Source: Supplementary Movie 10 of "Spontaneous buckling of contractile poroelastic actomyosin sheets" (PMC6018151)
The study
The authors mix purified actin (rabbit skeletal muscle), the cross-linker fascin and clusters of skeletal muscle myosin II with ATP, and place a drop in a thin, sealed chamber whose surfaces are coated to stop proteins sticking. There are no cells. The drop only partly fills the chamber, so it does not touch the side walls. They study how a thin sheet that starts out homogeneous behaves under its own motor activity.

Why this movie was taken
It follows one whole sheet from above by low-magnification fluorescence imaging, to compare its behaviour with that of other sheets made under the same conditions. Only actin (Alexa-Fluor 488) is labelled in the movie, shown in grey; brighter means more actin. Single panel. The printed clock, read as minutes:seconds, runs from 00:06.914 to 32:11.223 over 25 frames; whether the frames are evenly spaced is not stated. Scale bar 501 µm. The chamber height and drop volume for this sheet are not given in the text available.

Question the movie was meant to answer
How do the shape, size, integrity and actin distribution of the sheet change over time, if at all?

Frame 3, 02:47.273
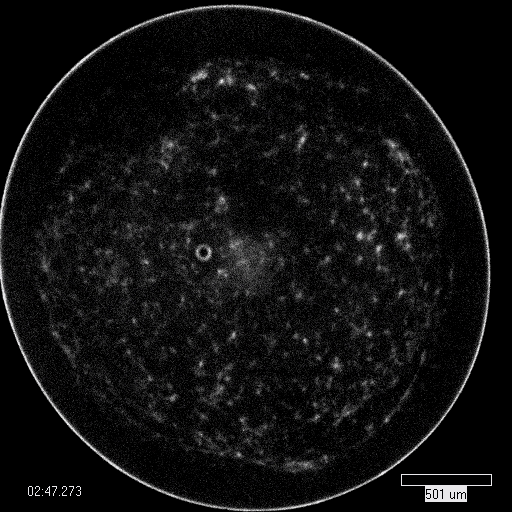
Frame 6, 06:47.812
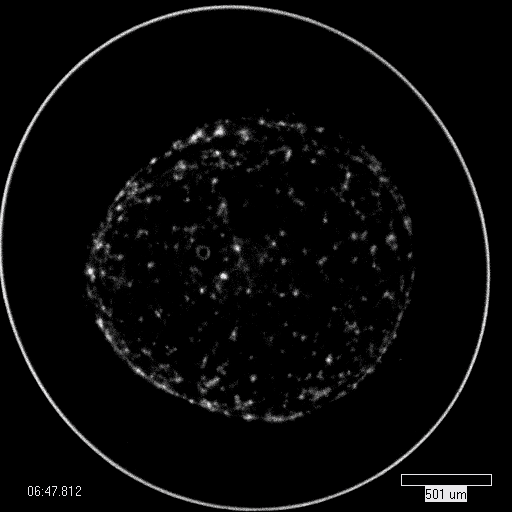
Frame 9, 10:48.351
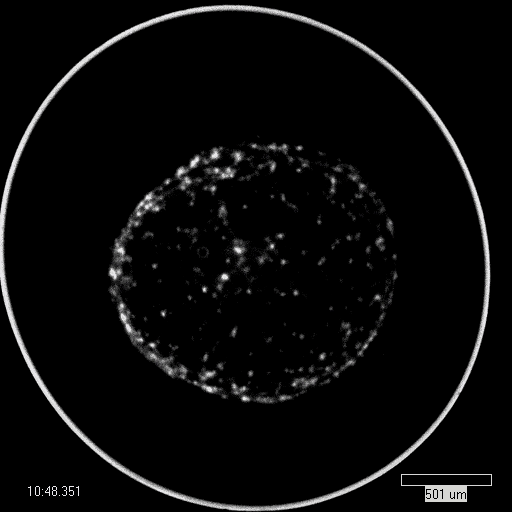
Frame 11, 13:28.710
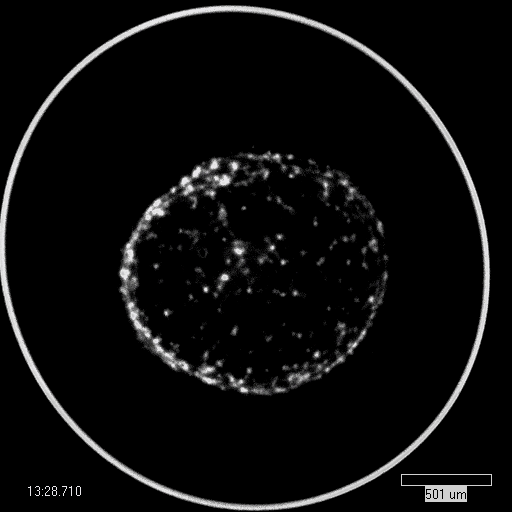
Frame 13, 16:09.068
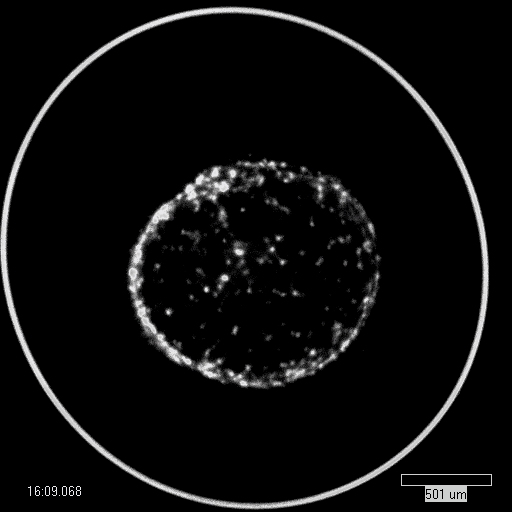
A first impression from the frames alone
A marginal gap seems to be bridged from outside, enclosed as a lens-shaped void, and closed by contraction. At 02:47 the gel edge is concave between two lobes. By 04:07 a chain of clumps spans the mouth of the gap with a second row behind it, so the actin-poor strip between them is now inside the gel. The strip then narrows, and the two rows travel together. The sheet is listed as ruptured, yet this defect does not spread and shrinks instead. Inference: hoop shortening at a contracting free edge can close a marginal defect. The bridge may be a faint network that was always there and only became visible as it condensed, or two separate edges meeting. These give opposite answers about whether the sheet tore.

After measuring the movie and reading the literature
Dim margin was probably gel, not a gap
In one shrinking protein sheet, a notch that seems to be bridged and closed was probably faint gel all along, though it shrank more than most of the rim and no image proves that it stayed connected.

What cannot be tested comes first: no unclipped frames between 01:27 and 04:07, no side view and no cutting experiment exist here, so whether the sheet stayed connected across the notch is inferred, not shown.

A drop of actin, fascin and myosin forms a gel that pulls inward from its edge. In this one sheet, the visible edge at upper left is deeply notched at 02:47, at 0.59-0.68 of the drop radius against 0.77-0.95 elsewhere. By 04:07 a row of clumps spans the notch with another row behind it, and the two rows later come together. That sequence is real.

The claim of a gap bridged from outside is not supported. The sector was dim from the first frame, yet at 02:47 it held more faint spots than cleared fluid did: 10 against 3 at one threshold (p=0.01), 6 against 2 at a stricter one (p=0.06). With a broader filter the stricter count is 2 against 1, and the single brightest spot lay in a control area. None of ten bridge clumps could be traced back securely. As the bridge appeared, the flanking lobes moved inward without swinging together, although they converged by about 9 degrees afterwards.

The best outside evidence is one panel of Supplementary Figure 19, matched to this stage by appearance. Its velocity arrows cross the notch and point inward like their neighbours. They may be partly interpolated. Supplementary Movie 9, one of four movies opened, shows dim marginal sectors gaining a continuous rim as the edge sweeps in. It cannot show whether such pockets close or merely brighten.

One measurement counts against my first reading. I had said that the gap shrank no more than the rest. With 20 gap triangles and 223 other rim triangles, the gap fell to 0.11 of its area and the rest to 0.19. It ranks second of twelve sectors. The lower-left sector at 210-239 degrees reached 0.10 without being dim or notched, so strong shrinkage does not need a void, but closure beyond ordinary contraction is not excluded.

My reading, about 78%, is that the notch marks where gel became too faint to see, and that contraction packed it into view. Display clipping makes the strip look emptier than can be known. A true bridged void keeps about 12%. The text calls this gel ruptured, while the caption says only that it does not buckle; no opening tear was seen in this sector. Neither the passages nor the caption I read discusses the notch.

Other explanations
1. Two edges met, or a bridge formed across a true void that contraction then closed: about 12%. For: chain appears within one 80 s interval; gap shrinks more than the rim (0.11 against 0.19); lobes later converge by about 9 degrees. Against: no such approach at frames 3-4; inward PIV vectors and faint foci in the notch; an ordinary sector shrank equally (0.10).
2. A tear between the rows that later closes: about 4%. For: the text says the gel ruptured. Against: no opening phase; separation falls from first sight.
3. Rows at different heights overlapping in projection: about 6%. Not testable without a side view; clumps stay tracked and distinct until late.
'Hoop closure' could account for extra shrinkage in the gap, but the same shrinkage in an unnotched sector means that it is not required. Display clipping adds to the look of a void but does not cause the starting dimness.

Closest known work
Nearest opened: PMC6018151 (source; passages, figures, SI): edge-first contraction and a dense rim in this sheet; not the dim sector. PMC5067607 (opened by passages): light-activated actomyosin gels whose boundary shape sets deformation, including inner boundaries of hollow squares, and which need intact connections; imposed shapes, not a spontaneous notch. Title and abstract only: PMC5007339 (telescopic contraction of disordered networks), PMC4309897 (epithelial gap closure, cellular). Left as new: only the remark that in one sheet a dim marginal sector looks like a bridged gap; searches found no report of closure of a marginal defect in a free sheet, and this movie does not show one.

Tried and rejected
Equal shrinkage of gap and rim: claimed from three regions, withdrawn after 20 gap and 223 other triangles. Tracing bridge clumps back: 0 of 10 secure. Mean brightness of notch against fluid: no difference. First notch polygon caught part of the left lobe; trimmed. Gel-mask areas failed at frames 7-8. Movie 9 'shrinks with the gel': withdrawn. At a fixed threshold its left pocket falls from 10,933 to 150 px over frames 14-17, much faster than the gel, but rising brightness fills it, so this cannot separate closure from densification. Frame matching by clock between figure and movie was not secure.

